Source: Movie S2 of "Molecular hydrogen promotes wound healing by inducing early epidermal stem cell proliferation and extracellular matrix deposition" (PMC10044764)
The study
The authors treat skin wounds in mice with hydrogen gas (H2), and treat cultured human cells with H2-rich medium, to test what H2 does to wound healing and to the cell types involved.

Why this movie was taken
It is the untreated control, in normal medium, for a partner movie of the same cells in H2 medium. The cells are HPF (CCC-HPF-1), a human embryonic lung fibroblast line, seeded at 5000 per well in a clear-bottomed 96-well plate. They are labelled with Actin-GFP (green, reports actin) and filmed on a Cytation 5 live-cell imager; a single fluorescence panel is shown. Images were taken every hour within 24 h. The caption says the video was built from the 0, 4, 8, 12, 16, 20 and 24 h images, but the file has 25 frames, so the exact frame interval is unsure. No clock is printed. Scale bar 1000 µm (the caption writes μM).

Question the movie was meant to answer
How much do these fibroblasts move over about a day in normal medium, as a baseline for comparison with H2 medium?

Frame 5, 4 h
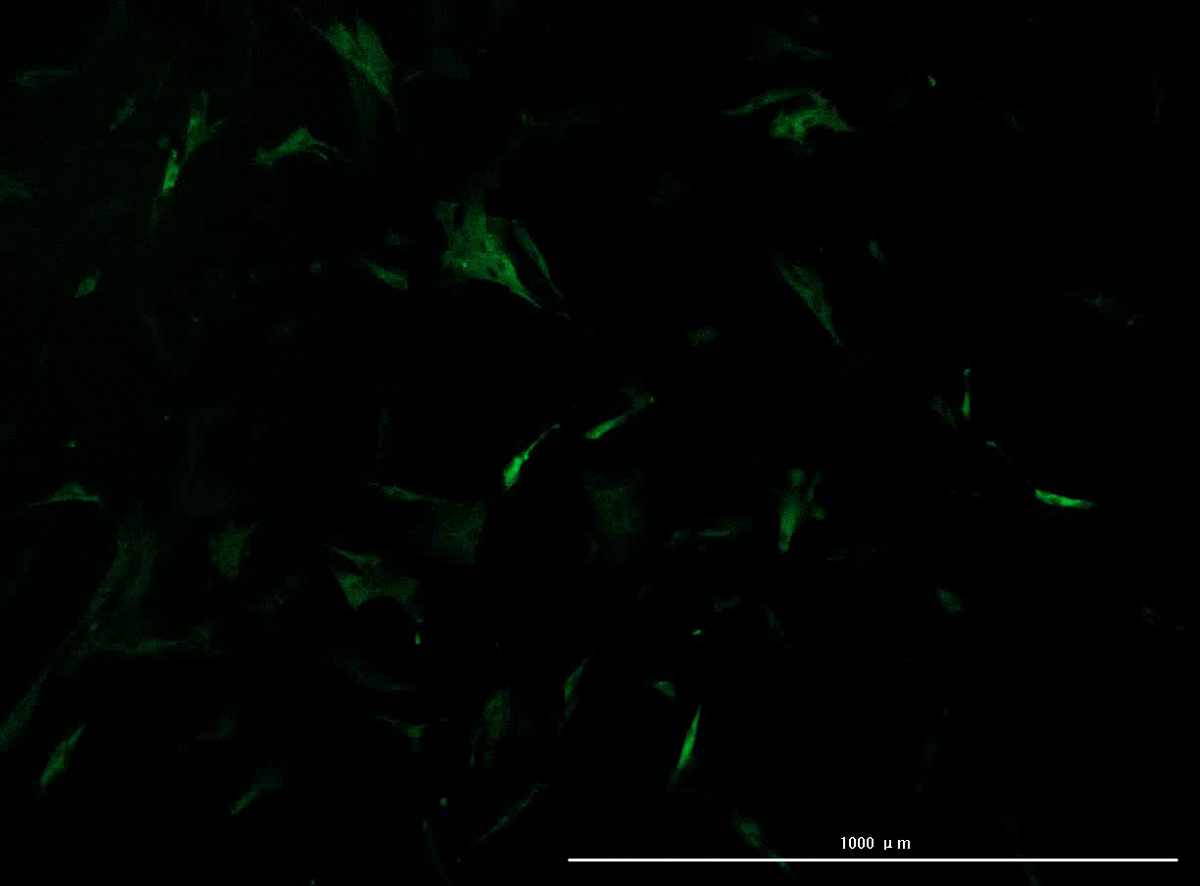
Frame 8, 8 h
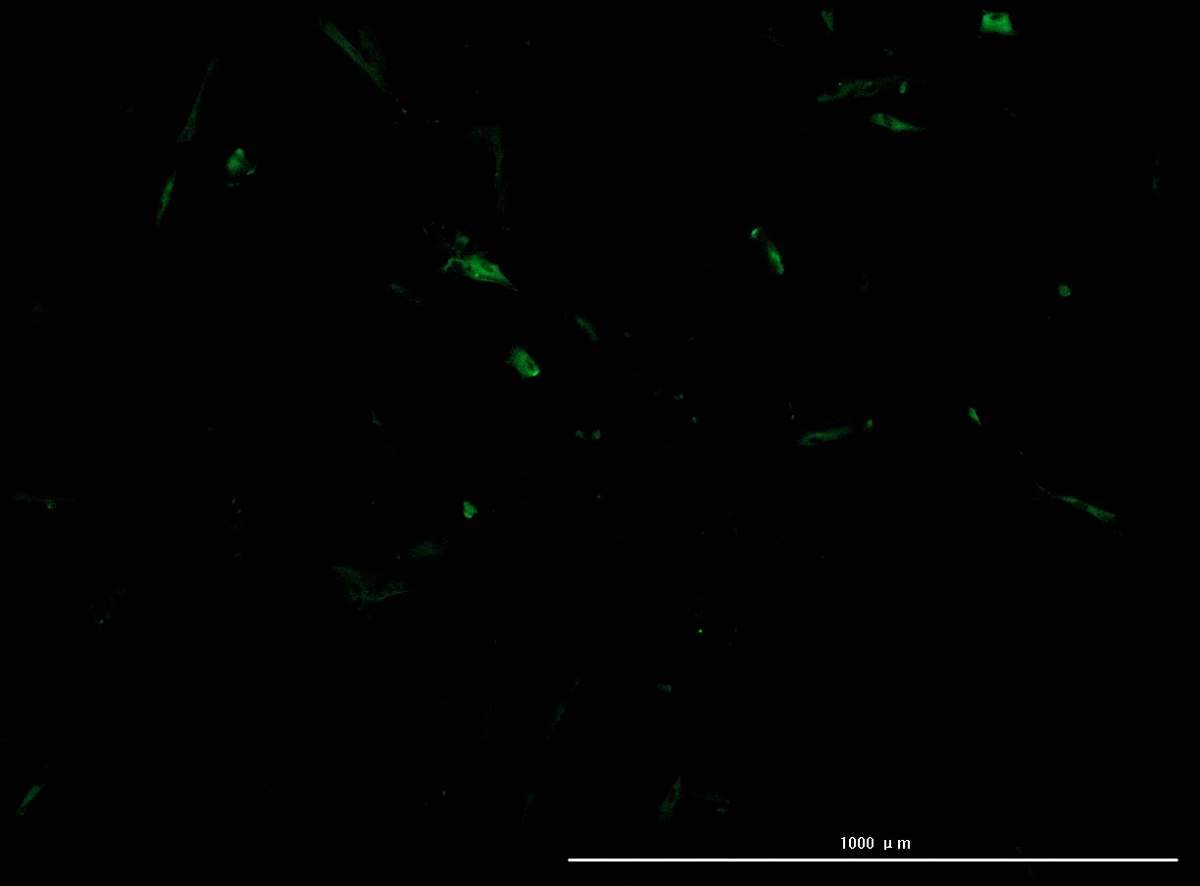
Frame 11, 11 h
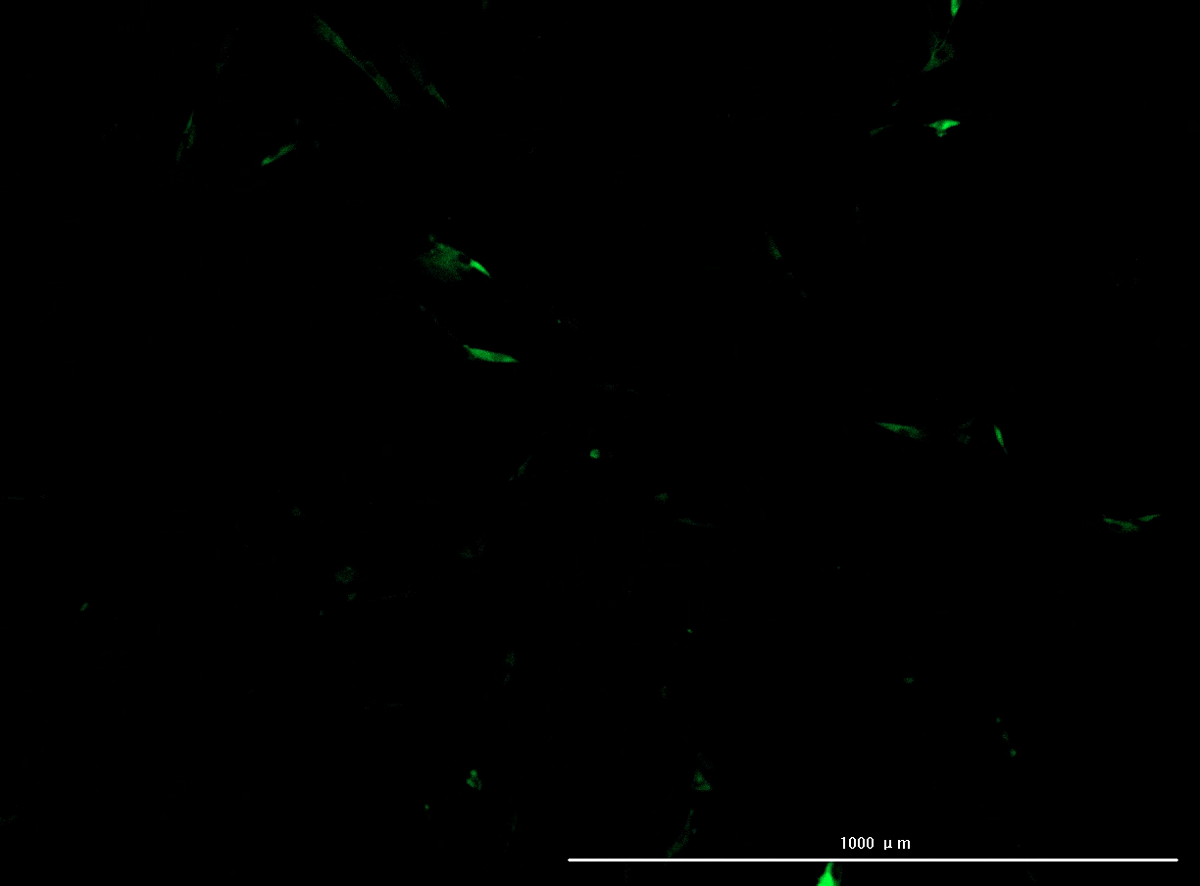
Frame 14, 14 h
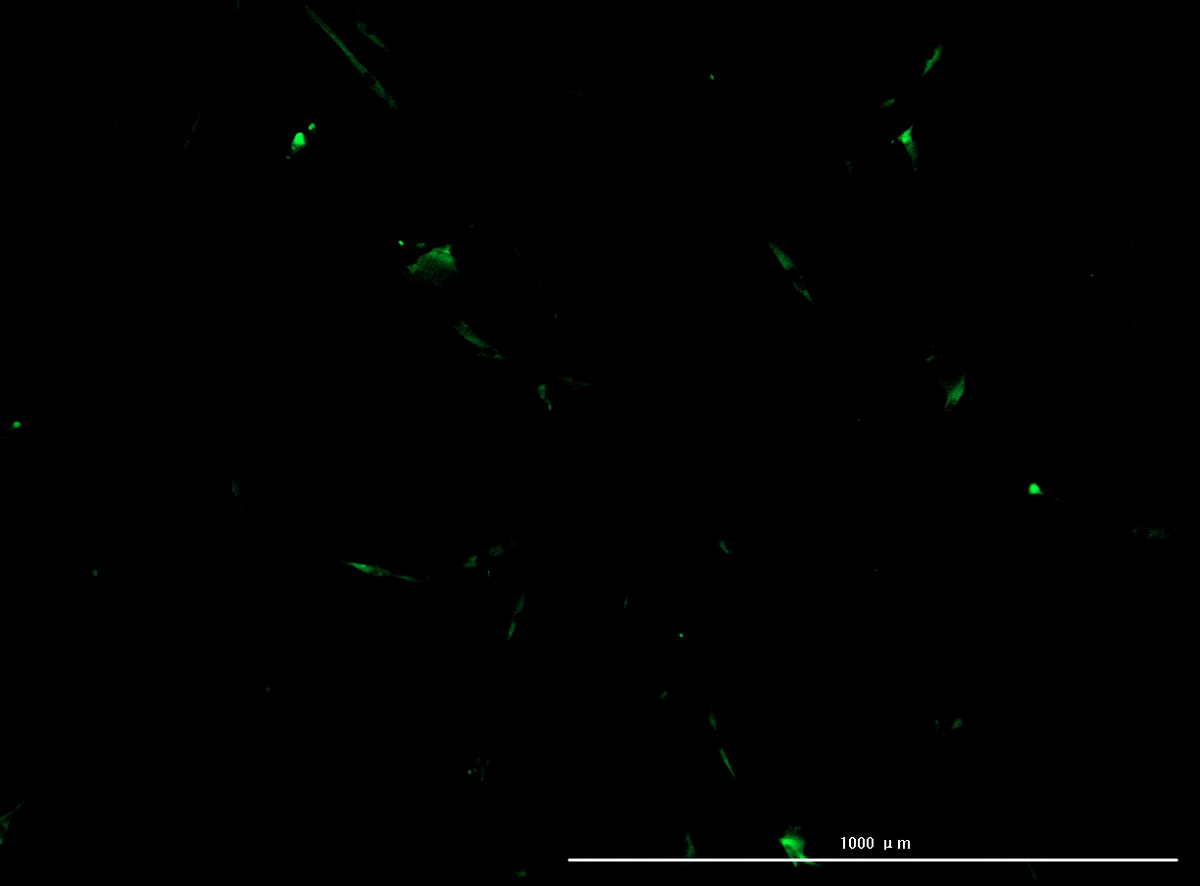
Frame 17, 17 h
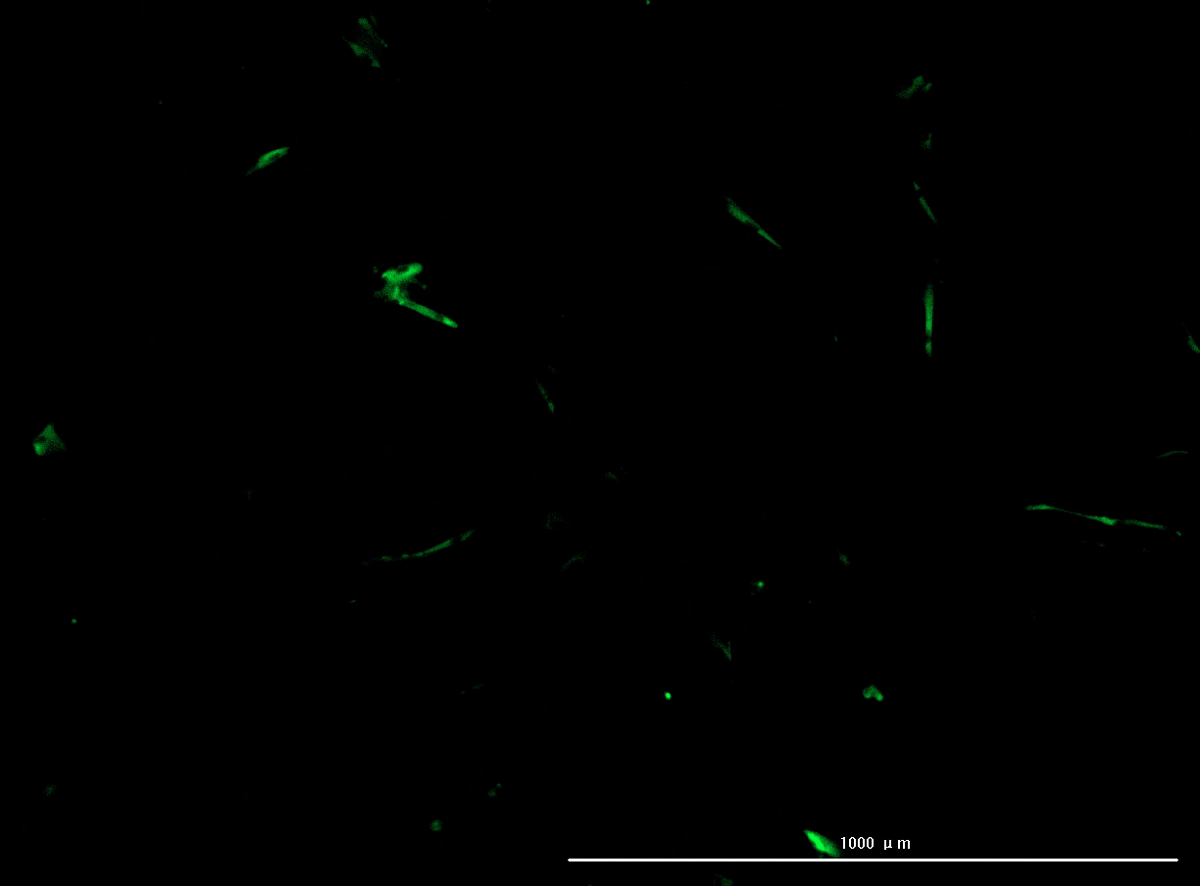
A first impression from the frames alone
A fibroblast appears to crawl along its former partner's path and meet it again. Seen: after the long structure resolves by 4 h, the small upper body does not wander off. It creeps down the line of the old process in small steps through 11 h, makes a larger step by 12 h, and by 15 h lies within about one cell width of where the lower body sat at 4 h (roughly 200 µm net). The lower body meanwhile moves slowly ahead toward the edge. At 16-17 h a stretched shape spans the gap between them, at nearly the same site as the structure seen at 0-3 h. The notes treated the early separation and the late long cell as unrelated events. Established: crawling cells leave fibronectin, retraction fibres and membrane residue that other cells can follow. Inference: trail following, or reuse of a persistent adhesive track. The close-up chain of positions is fairly continuous, but identity at 11-12 h and 15-16 h needs care.

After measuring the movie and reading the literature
One fibroblast moves down an old cell track
In one event in a control movie, a small fibroblast body drifts about 0.2 mm in ten hours along the line where a long cell process had been and then appears to touch the cell ahead of it, but elongated cells moving along their own axis would do much the same, and ending on another cell's old site was about as common as chance.

Said first: the tests that would decide trail following (a nuclear label, a matrix or membrane stain, unclipped images) cannot be run on this file, and the ones that could be run do not favour it. This is one event in one movie.

The motion is real. A long curved actin-GFP structure at 0-3 h resolves into a small upper and a larger lower body. Over ten hours the upper body moves 216 µm, nearly straight, mostly 5-30 µm per hour with one 75 µm step, and ends 30 µm from the lower body's earlier site. At 15-16 h a stretched shape spans both positions. Stage drift is far too small to explain it.

Three qualifications matter. The background is clipped to black within hours; faint specks lie between the bodies at most times but not at 10 h, so neither a lasting thread nor a true separation is shown. The upper body already belonged to the structure, so the track may be its own. And the stretched shape could be two overlapping cells or one extended cell; it covers only the lower end of the early structure.

Does the path need a trail? It averages 10 µm from the 3 h ridge, better than random rotations (p=0.016) but not than paths within 30° of the same heading (p=0.11). The fit to the 1-2 h ridges is looser, about 20 µm, and neither half of the path is unusual alone. Narrow rotations are the fairer comparison, since elongated objects in both movies step along their own axis, 72% within 30°. One point stands for the reader: late on, the path bends with the ridge, 6.6 µm from it against 27 µm from a straight extrapolation.

Across the movies, old outlines are hardly revisited beyond chance after 8-12 h. Tracks end on another object's former site in 1 of 19 windows here (0.8 expected) and 9 of 67 in H2 (6.0 expected). By eye, H2 cells retract tails without a clear follower.

The large step follows newcomers coming to about 40 µm, which fits contact inhibition, but contact is not resolved. Identity is also weakest there, though continuity is the simpler reading.

The source paper uses the movie only for distance moved. Trail use is known in MDCK and breast tumour cells. I judge this ordinary axis-aligned crawling on or beside an old process, cause untested.

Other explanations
1) Following a deposited trail or adhesive residue, the reader's idea (about 12%). Seen: path close to the ridge; late bend with it. Against: 1 event; not unusual within ±30°; endpoints on other objects' former sites at about chance; old outlines of elongated objects not clearly revisited, occupancy ratio own/rotated about 2.5 at 1 h but 1.1-1.7 (control, n=23, very low occupancy) and 1.1-1.2 (H2, n=80) at 8-12 h. The short-lag values show the measure works, but neither test has power for a rare event.
2) Push by newcomers, contact inhibition (about 10% as main cause; plausible for the one 75 µm step). Nearest visible newcomer edge 156 µm at 7 h, about 112 at 8-9 h (ignoring an 11 µm speck), 38-40 at 10 h, then the step, and the newcomers turn upward. Against: drift down the line began earlier; contact is not resolved; 1 event.
3) Identity swap or coincidence (about 13%). No nuclear label; 3-4, 10-11 and 14-15 h are ambiguous. Against at 10-11 h: nothing else visible lay near the new position and the new cluster is accounted for by newcomers.
4) Stage drift: excluded as the cause. Display clipping does not cause the motion but may create part of the apparent separation.

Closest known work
Nearest opened: PMC8257581 (passages): MDCK cells leave long-lived footprints with fibronectin and laminin, and later cells move more persistently on conditioned tracks. Same: possible re-use of visited ground. Different: epithelial cells on printed lines, many cells, stained substrate.
PMC9091308 (opened, passages): MCF10CA cells leave vesicle- and hyaluronan-rich trails used by follower cells. Same: follower on a leader's trail. Different: tumour cells, labelled trails, tracking with enzyme test.
Left as new: only one unlabelled example of a similar-looking path in a lung fibroblast; no new mechanism.
Not opened, search openings only: PMC4761371 (contact inhibition, including embryonic fibroblasts; bears on the 10-11 h step), PMC6342997 (cancer cell migration on fibroblast protrusions in collagen), PMC10881163 (fibroblasts move discontinuously with abrupt tail retraction).

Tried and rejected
Stage drift and repeated or spliced frames: neither found. Hidden connection by log display and a signal profile beside the line between bodies: inconclusive, and absent at 10 h. Fluorescence conservation at the meeting: intensities vary too much. Re-use of old outlines and of other objects' former sites: no convincing excess; control numbers are small, and I did not check whether its single automatic hit is the focal cell. Path fit in parts: neither part is significant within ±30°. Two scripts stopped on errors (end of) and were replaced by checks.

